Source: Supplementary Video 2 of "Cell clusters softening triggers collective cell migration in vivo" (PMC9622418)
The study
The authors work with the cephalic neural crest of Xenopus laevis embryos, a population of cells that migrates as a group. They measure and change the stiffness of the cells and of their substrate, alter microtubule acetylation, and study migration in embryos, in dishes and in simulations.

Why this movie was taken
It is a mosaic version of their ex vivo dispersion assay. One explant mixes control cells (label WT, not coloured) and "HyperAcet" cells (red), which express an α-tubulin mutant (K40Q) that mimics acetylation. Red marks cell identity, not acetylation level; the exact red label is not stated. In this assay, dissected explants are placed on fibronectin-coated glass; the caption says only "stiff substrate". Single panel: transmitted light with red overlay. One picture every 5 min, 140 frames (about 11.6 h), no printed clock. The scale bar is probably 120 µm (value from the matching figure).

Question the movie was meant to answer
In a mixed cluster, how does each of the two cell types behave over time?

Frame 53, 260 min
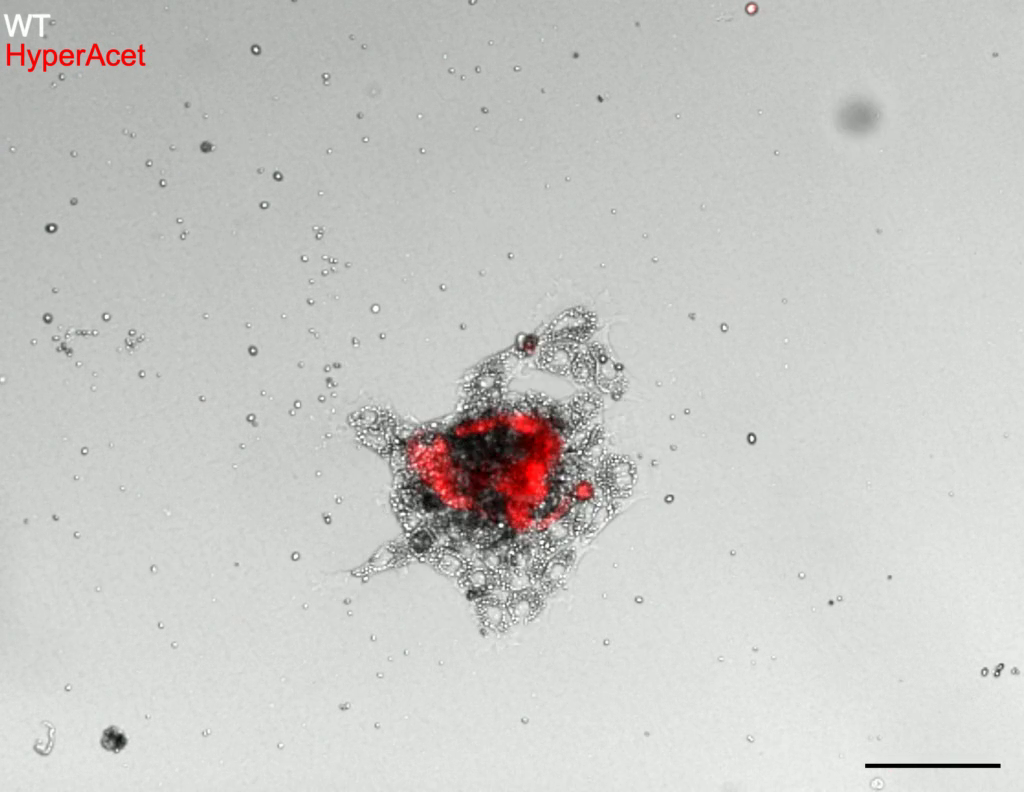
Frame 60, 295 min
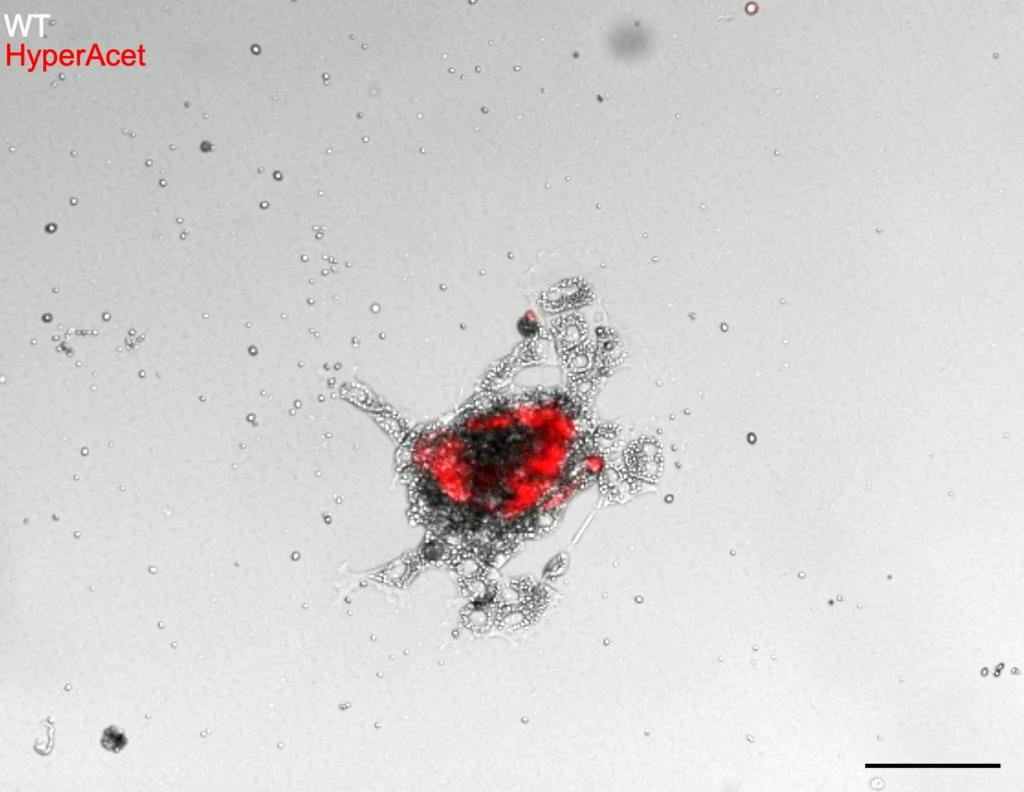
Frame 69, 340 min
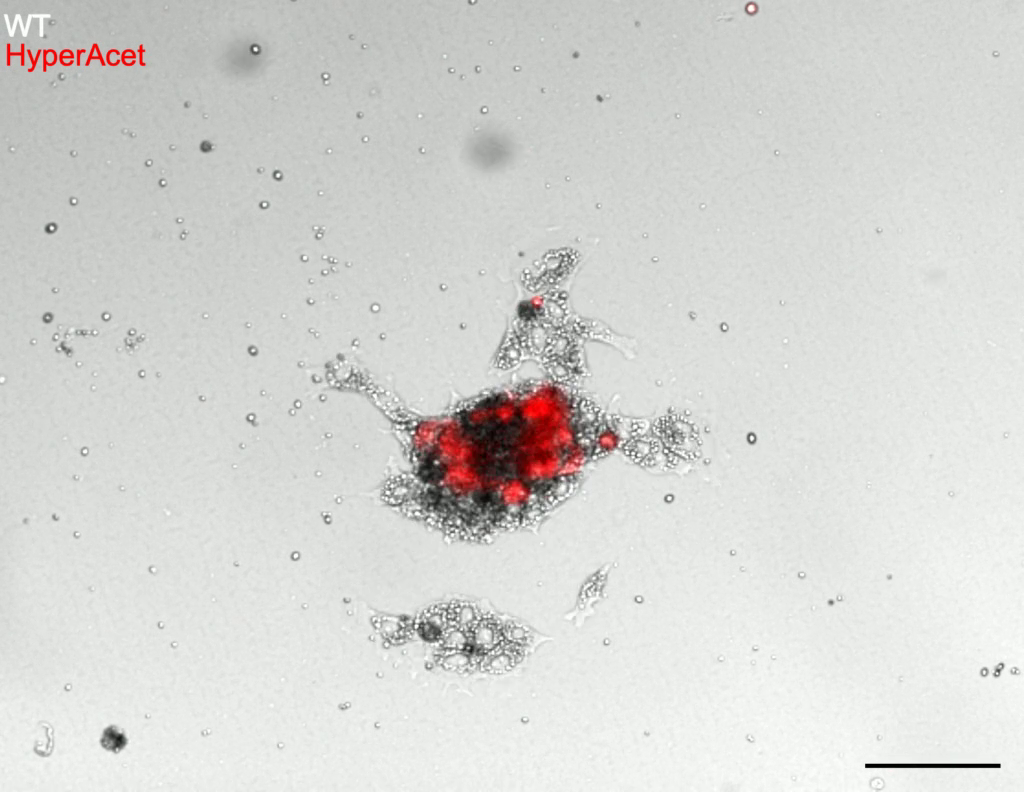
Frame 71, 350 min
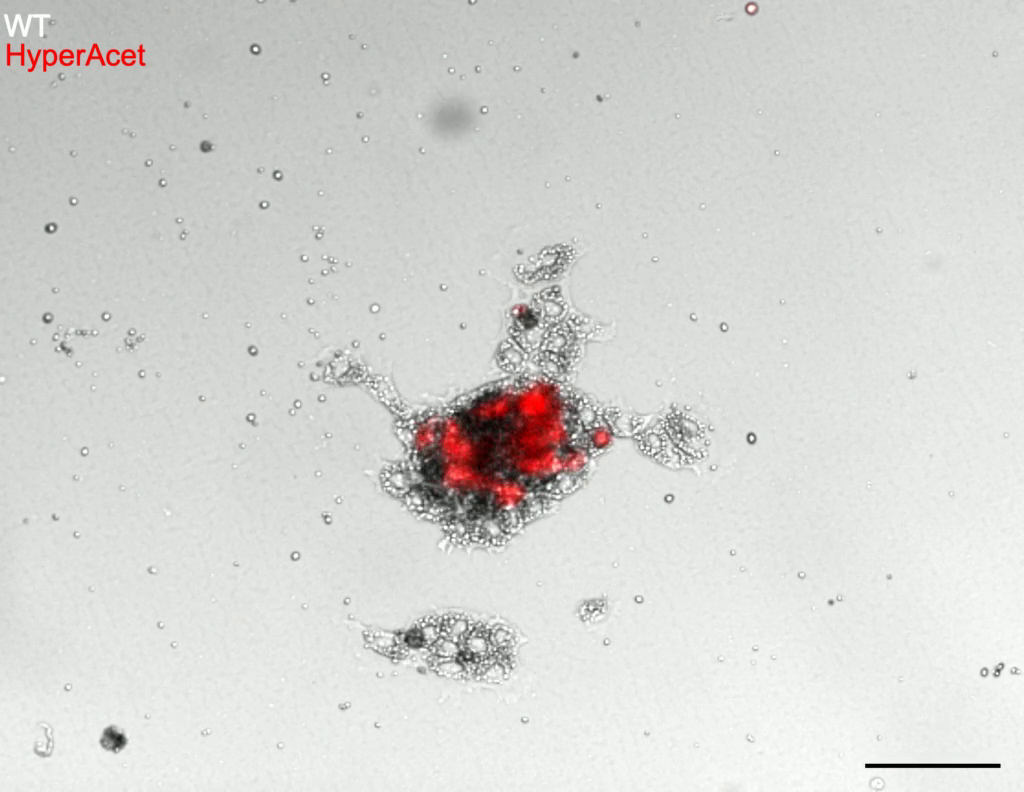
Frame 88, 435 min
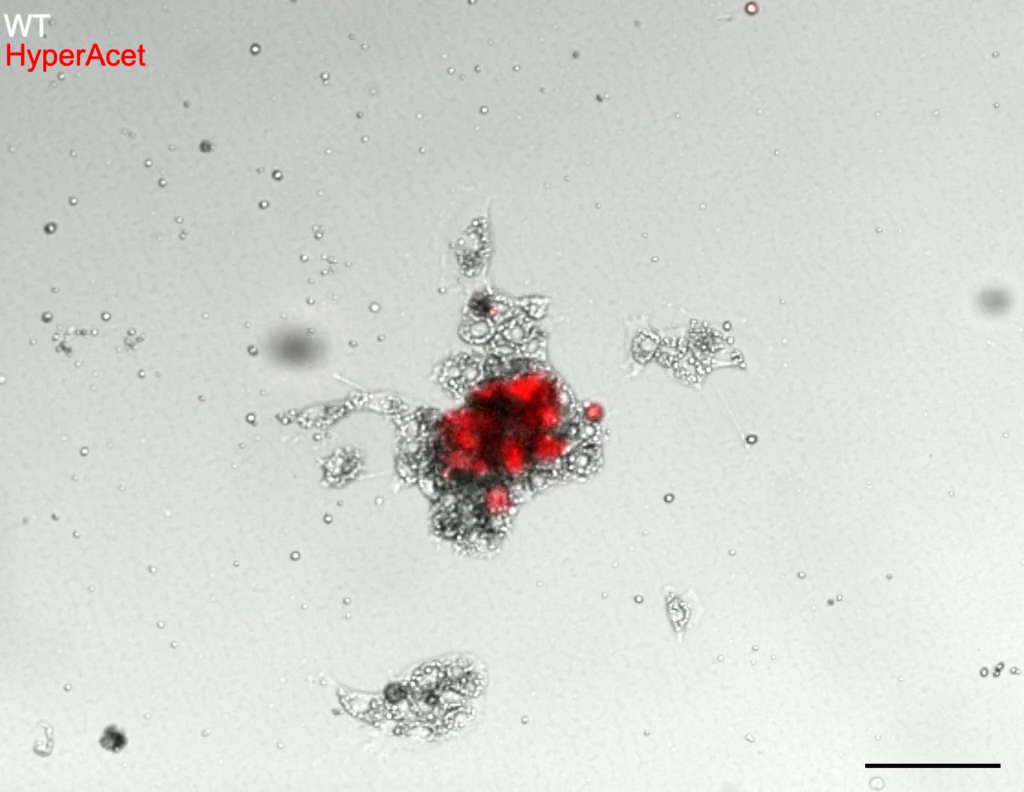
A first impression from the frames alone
Core rounding may be release from pulling by control arms, not only K40Q contraction. From about 275 to 375 min the K40Q territory is drawn out, with corners pointing toward the roots of the side arms. After the arms part from it (right about 395, left about 405-410 min), the territory loses those corners and is blunter by 435-455 min. The notes put its largest area at 260-340 min and its smallest after 610 min. A cohesive core stretched by control traction would shrink when the arms let go, without any active K40Q response. The all-HyperAcet explant shrinking without controls argues against this as the whole explanation.

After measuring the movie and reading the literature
One mutant-core corner pulls in as arm parts
In one mixed frog neural crest explant, the mutant core begins losing its stretched shape before the normal-cell side arms break away, and at only one of five breaks does the nearby core edge clearly pull in.

The question is whether the K40Q-rich core rounds because control-cell arms that stretched it let go. This is one explant; no arm was cut and no force measured, so cause is untested.

The stretched phase is seen. Aspect ratio rises from 1.05 at 155 min to about 1.65 at 305-335 min, with corners near the arm roots. The right arm parts between 390 and 395 min, the left by 405 min. Debris drift is negligible here and no frames repeat.

The size change is mostly not real. A red rim encloses unlabelled cells at about 260-340 min, and a filled outline counts them. Unfilled red area stays within roughly 10-12 thousand pixels.

The order of events is mixed, but mostly against release as the main cause. Aspect ratio falls from 1.66 to 1.41 between 330 and 390 min with both side arms attached, and is about 1.56 at 450 min after they part. Part of the fall is widening across the axis after the lower control cluster leaves. This meets the reader's refuting condition of shortening before rupture. On the other side, outline width drops from 163 to 145 pixels at 390-405 min, 18 of the 44 lost between 355 and 435 min, and outline aspect ratio dips at 400 and 430-435 min. Strain from red texture is not exceptional at the ruptures.

Across five partings, the near edge clearly retracts at one, the left arm. That edge moves about 12 pixels (about 11 µm if the bar is 120 µm), first of 80 overlapping windows at two thresholds and third at a stricter one. The corner was already creeping in, with half its red signal gone by 390 min. In a second left cycle the edge retracts by 480 min, before the chain parts at 485 min. Core-side retraction may therefore precede or help cause a break; five-minute sampling cannot settle it.

The one all-HyperAcet explant stretches to about 2.1 and ends near 1.2 without control cells, so control arms are not required. It also sheds a fragment, and the control explant's shape varies too.

The paper prints two time points and uses the movie to show that red cells stay while controls disperse. It reports lower traction and retained E-cadherin. Tension across separating crest contacts is known. What remains new is one corner's retraction in one mosaic explant.

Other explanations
1. Release from control-arm traction as the main cause (the reader's idea). For: left step near neck failure; 18 of 44 px of outline width lost at 390-405 min. Against: AR falling before rupture, near-edge retraction at 1 of 5 partings, retraction before the second left parting. Main cause about 15%; contributor at the left corner about 45%.

2. Core or corner-cell retraction breaks the left arm. For: left edge creeps 418 -> 424 px over 360-390 min, corner red halved by 390, edge step starting at 395-400 min, and the second cycle runs in this order. Against: 5-min sampling cannot order events at 395-405 min. About 40% for the left event.

3. Active K40Q contraction or cohesion alone. For: the all-HyperAcet explant compacts without controls, outline 5.4k -> 2.8k px, though a fragment leaves at about 234-252 min. Against: unfilled red area in the mosaic barely changes. About 20%.

4. Balance of pulls: AR is near its peak as the bottom control cluster leaves (about 330 min), then height grows 118 -> 142 px by 400 min, so AR falls partly by widening across the axis. About 50% as a contributor.

5. Measurement: filled interior, weak corner cell, satellite cell. About 80% for the area peak; it does not explain the AR rise, seen at several thresholds.

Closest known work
Nearest: PMC5988567 (Roycroft 2018, passages opened). Xenopus neural crest; tension builds across cell-cell contacts and drives separation, tested by ablation and traction microscopy. Same: separating crest cells pull on their contact. Differs: no mosaic core, no tissue-scale shape.
PMC4552721 (Scarpa 2015, passages opened): inward traction at cluster edges pulls junctions apart; E-cadherin lowers edge traction and dispersal. Differs: whole clusters, not mosaics.
PMC11285874 (passages opened): adherent aggregates cycle through protrusion, retraction and detachment. Differs: another system, confined.
PMC9622418 (source; passages opened).
Left as new: only the single left-corner retraction in a mosaic core. No paper on it was found; the search covers open titles and abstracts only.

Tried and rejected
Filled-outline area was rejected as a size measure because it includes the unlabelled interior. Mask width and right edge are unstable because the red satellite joins and leaves the mask. Optical-flow strain and 15-min affine fits gave nothing exceptional at the ruptures; the affine fits vary by several percent and change sign, so they are weak negatives (x strain -4.0% for 380-395 min, +0.3% for 395-410, -4.9% for 410-425). One hit at rank 0.02 among five partings is modest evidence. I first read the second left cycle as the edge moving out on re-attachment; in fact the edge is already out at 450-460 min, with a red cell appearing at the corner, before the chain is fully continuous at about 470 min, so it is not evidence for coupling. In Video 1 the control panel's AR also swings between 1.06 and 1.53, so AR swings are not specific to K40Q. A check gave no output and was rerun as a check. Video 3 was not measured.

